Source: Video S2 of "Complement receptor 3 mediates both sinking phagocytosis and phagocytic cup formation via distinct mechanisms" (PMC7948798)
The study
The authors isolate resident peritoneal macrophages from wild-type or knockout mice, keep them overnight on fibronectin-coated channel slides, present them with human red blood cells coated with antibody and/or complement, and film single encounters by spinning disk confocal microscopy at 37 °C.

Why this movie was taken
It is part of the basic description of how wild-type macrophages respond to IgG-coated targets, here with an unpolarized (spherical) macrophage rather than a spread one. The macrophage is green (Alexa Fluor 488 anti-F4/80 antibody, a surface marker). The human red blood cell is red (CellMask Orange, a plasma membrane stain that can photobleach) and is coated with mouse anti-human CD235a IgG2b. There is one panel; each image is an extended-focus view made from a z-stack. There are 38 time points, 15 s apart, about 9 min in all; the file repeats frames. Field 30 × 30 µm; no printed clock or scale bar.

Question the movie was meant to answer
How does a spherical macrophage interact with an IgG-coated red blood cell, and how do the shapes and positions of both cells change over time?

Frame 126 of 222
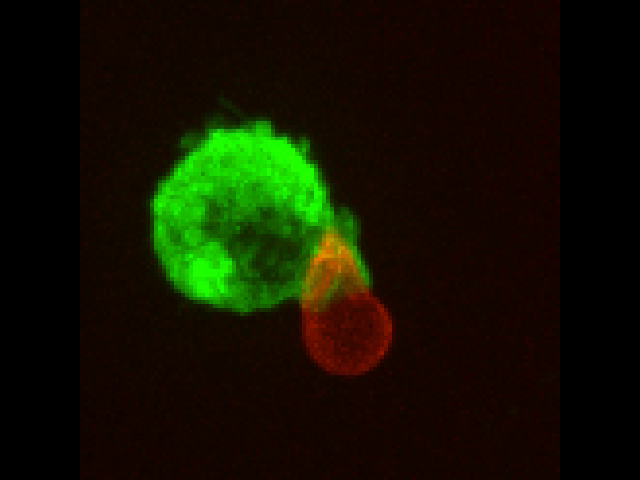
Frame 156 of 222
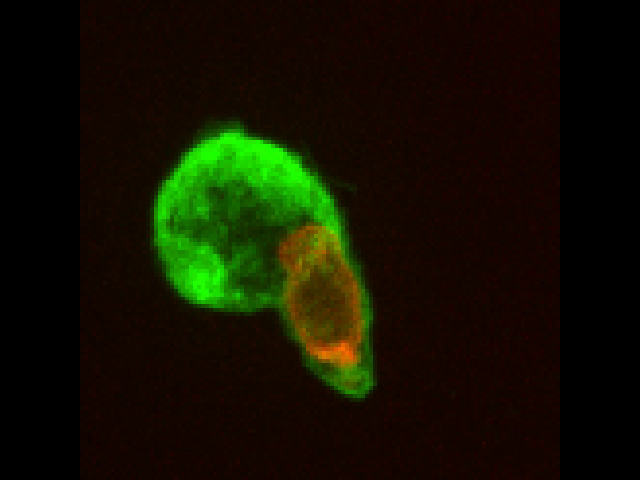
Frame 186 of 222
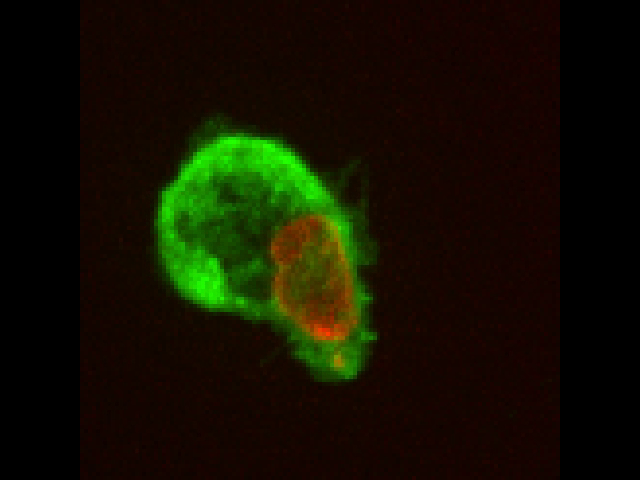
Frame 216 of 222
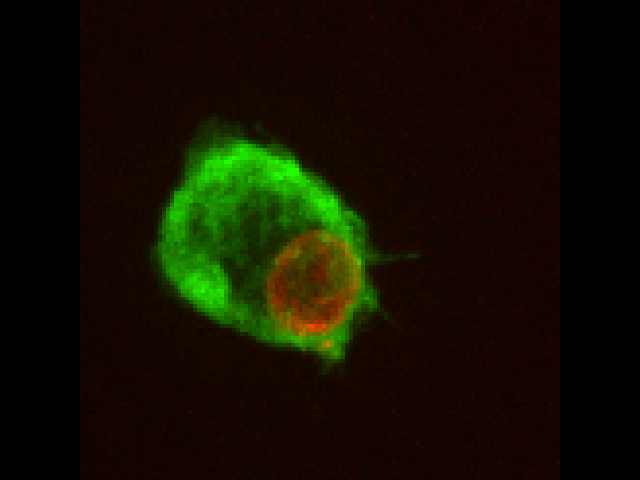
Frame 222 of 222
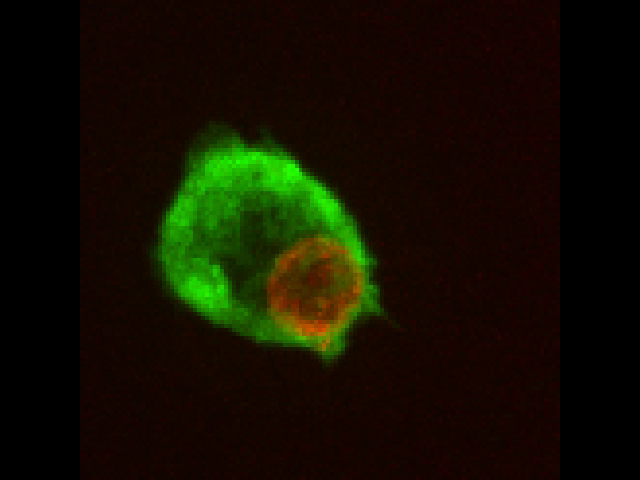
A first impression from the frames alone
The target withdraws from the closing sleeve and leaves a dyed bead in the collapsing tip. Seen: at 146 the red cell fills the sleeve to its end. From 152 the red cell moves back while the sleeve tip stays out, leaving an F4/80-bearing tail beyond the target. Faint dye in that tail becomes a compact spot by 177, follows the tip inward, and lies next to the red cell, perhaps joined to it, by 222. Inference: the spot may mark where the cup finally closed, with target membrane caught in the closing neck, either nipped off or left as a stretched tail. Alternatively the withdrawn space is a fluid-filled extension of the phagosome. The notes treat the bead mainly as a possible fragment; its use as a closure-site marker is an additional hypothesis.

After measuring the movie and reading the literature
Closing macrophage cup pinches off the target's tip
As the macrophage's sleeve closes around an antibody-coated red blood cell, a tiny piece of the cell's tip appears to be pinched off and drawn in separately, which the authors already point out with an arrow.

A macrophage that swallows an antibody-coated red cell must close its cup over a very soft target. Here the closing cup appears to cut off the target's end. The decisive tests, a lumen-access dye, bleaching of the bead and the raw z-stack, cannot be run on this file, so scission in this movie is inferred.

The observation holds. The sleeve passes the tip between f141 and f147. The red cell then withdraws while the green tip stays put to f171. A waist appears at f159, with a faint red cap beyond it, and by f171 there is a compact bead within the F4/80-bearing tip. The bead is 0.6-0.9 µm wide, about as small as this image can show. Green bleed-through is too weak to make it. It moves in with the tip and ends against the rounded red cell.

One measurement goes against a clean early cut. After removing the glow of the red cell, the bead's dye doubles between f165 and f201 while the red cell dims. A sealed fragment should not gain dye. Scattered cap membrane may have gathered into the bead, the projection may have changed, or a thin strand may persist. The saddle between bead and cell is within blur, so a strand is not excluded. I have lowered my confidence accordingly.

Video S4 makes pinching the better reading. A ball outside the cone is joined by a thread at f33; at f41 a dark gap separates them and the body has shortened from 13.2 to 10.9 µm. A similar ball lies beside the ingested cell at f101-113, though it overlaps the cell in between. Video S5 seems to be the same event. So the count is two events, both with a separate bead, one with a visible thread and break. S1, S3 and S6 cannot test it, and two chosen movies give no frequency.

None of this is new. The authors place an arrow on this bead in Figure 1B and write that the tip is pinched off during cup closure. They call it frequent, cite Videos S2 and S4, and draw it in Figure 12. That covers the reader's idea that the bead marks closure, though neither they nor I show the exact site. Published work on target constriction and antibody-driven nibbling fits.

What remains is small: in S2 the sleeve passes the tip before a waist is seen, in S4 the ball is pinched while outside. One event of each kind is only a lead. The fluid-filled extension remains untested.

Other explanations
1) Stretched tail still joined by a thin strand in S2: about 20%. For: bead dye rises, saddle within blur, overlap with the body at f222, and S4 has a thread stage. Against: no wide bridge; S4 does separate. 2) Fluid-filled phagosome extension with loose target membrane: about 10% as a description of the tail, compatible with a fragment. For: faint cap before the bead; condensation could explain the rising dye. Against: no clear dark lumen in the green channel; not decidable in projection. 3) Dye passed to macrophage membrane: about 5%. Against: compact bead arising from the red tip. 4) Bleed-through, compression or unrelated debris: below 2%. Percentages are judgements and overlap.

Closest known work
PMC7948798 (source, opened): same event and same explanation, including cup closure. Left over: the faint cap before the bead and the bead's rising dye, which the passages and figures read do not describe. PMC8585483 (opened): constriction of IgG targets, myosin-II in late closure, dumbbells, attempted partial eating and sudden pop-in of soft particles; those particles cannot easily be severed. PMC12716991 (opened): macrophages pinch off bites of about 1 µm from soft antibody-coated cells, as an alternative to whole engulfment rather than a by-product of closing around it.

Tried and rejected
Bleed-through as the bead's source: rejected. Saddle test for a thin strand: inconclusive. Constant bead dye, expected of a sealed fragment: came out against. The a check segmentation merged bead and body in most frames, so its gaps after f153 were not used. The S4 crop in a check missed the event and was redone. S4 ball dye falls from 24.2k (f41) to 15.0k (f56) and is 24.6k at f101, so dye in a small ball is not steady there either; body totals at f101-113 are cut by the crop and the shares were not used. S1, S3 and S6 could not serve as negative controls. Literature searches gave no closer erythrocyte case.

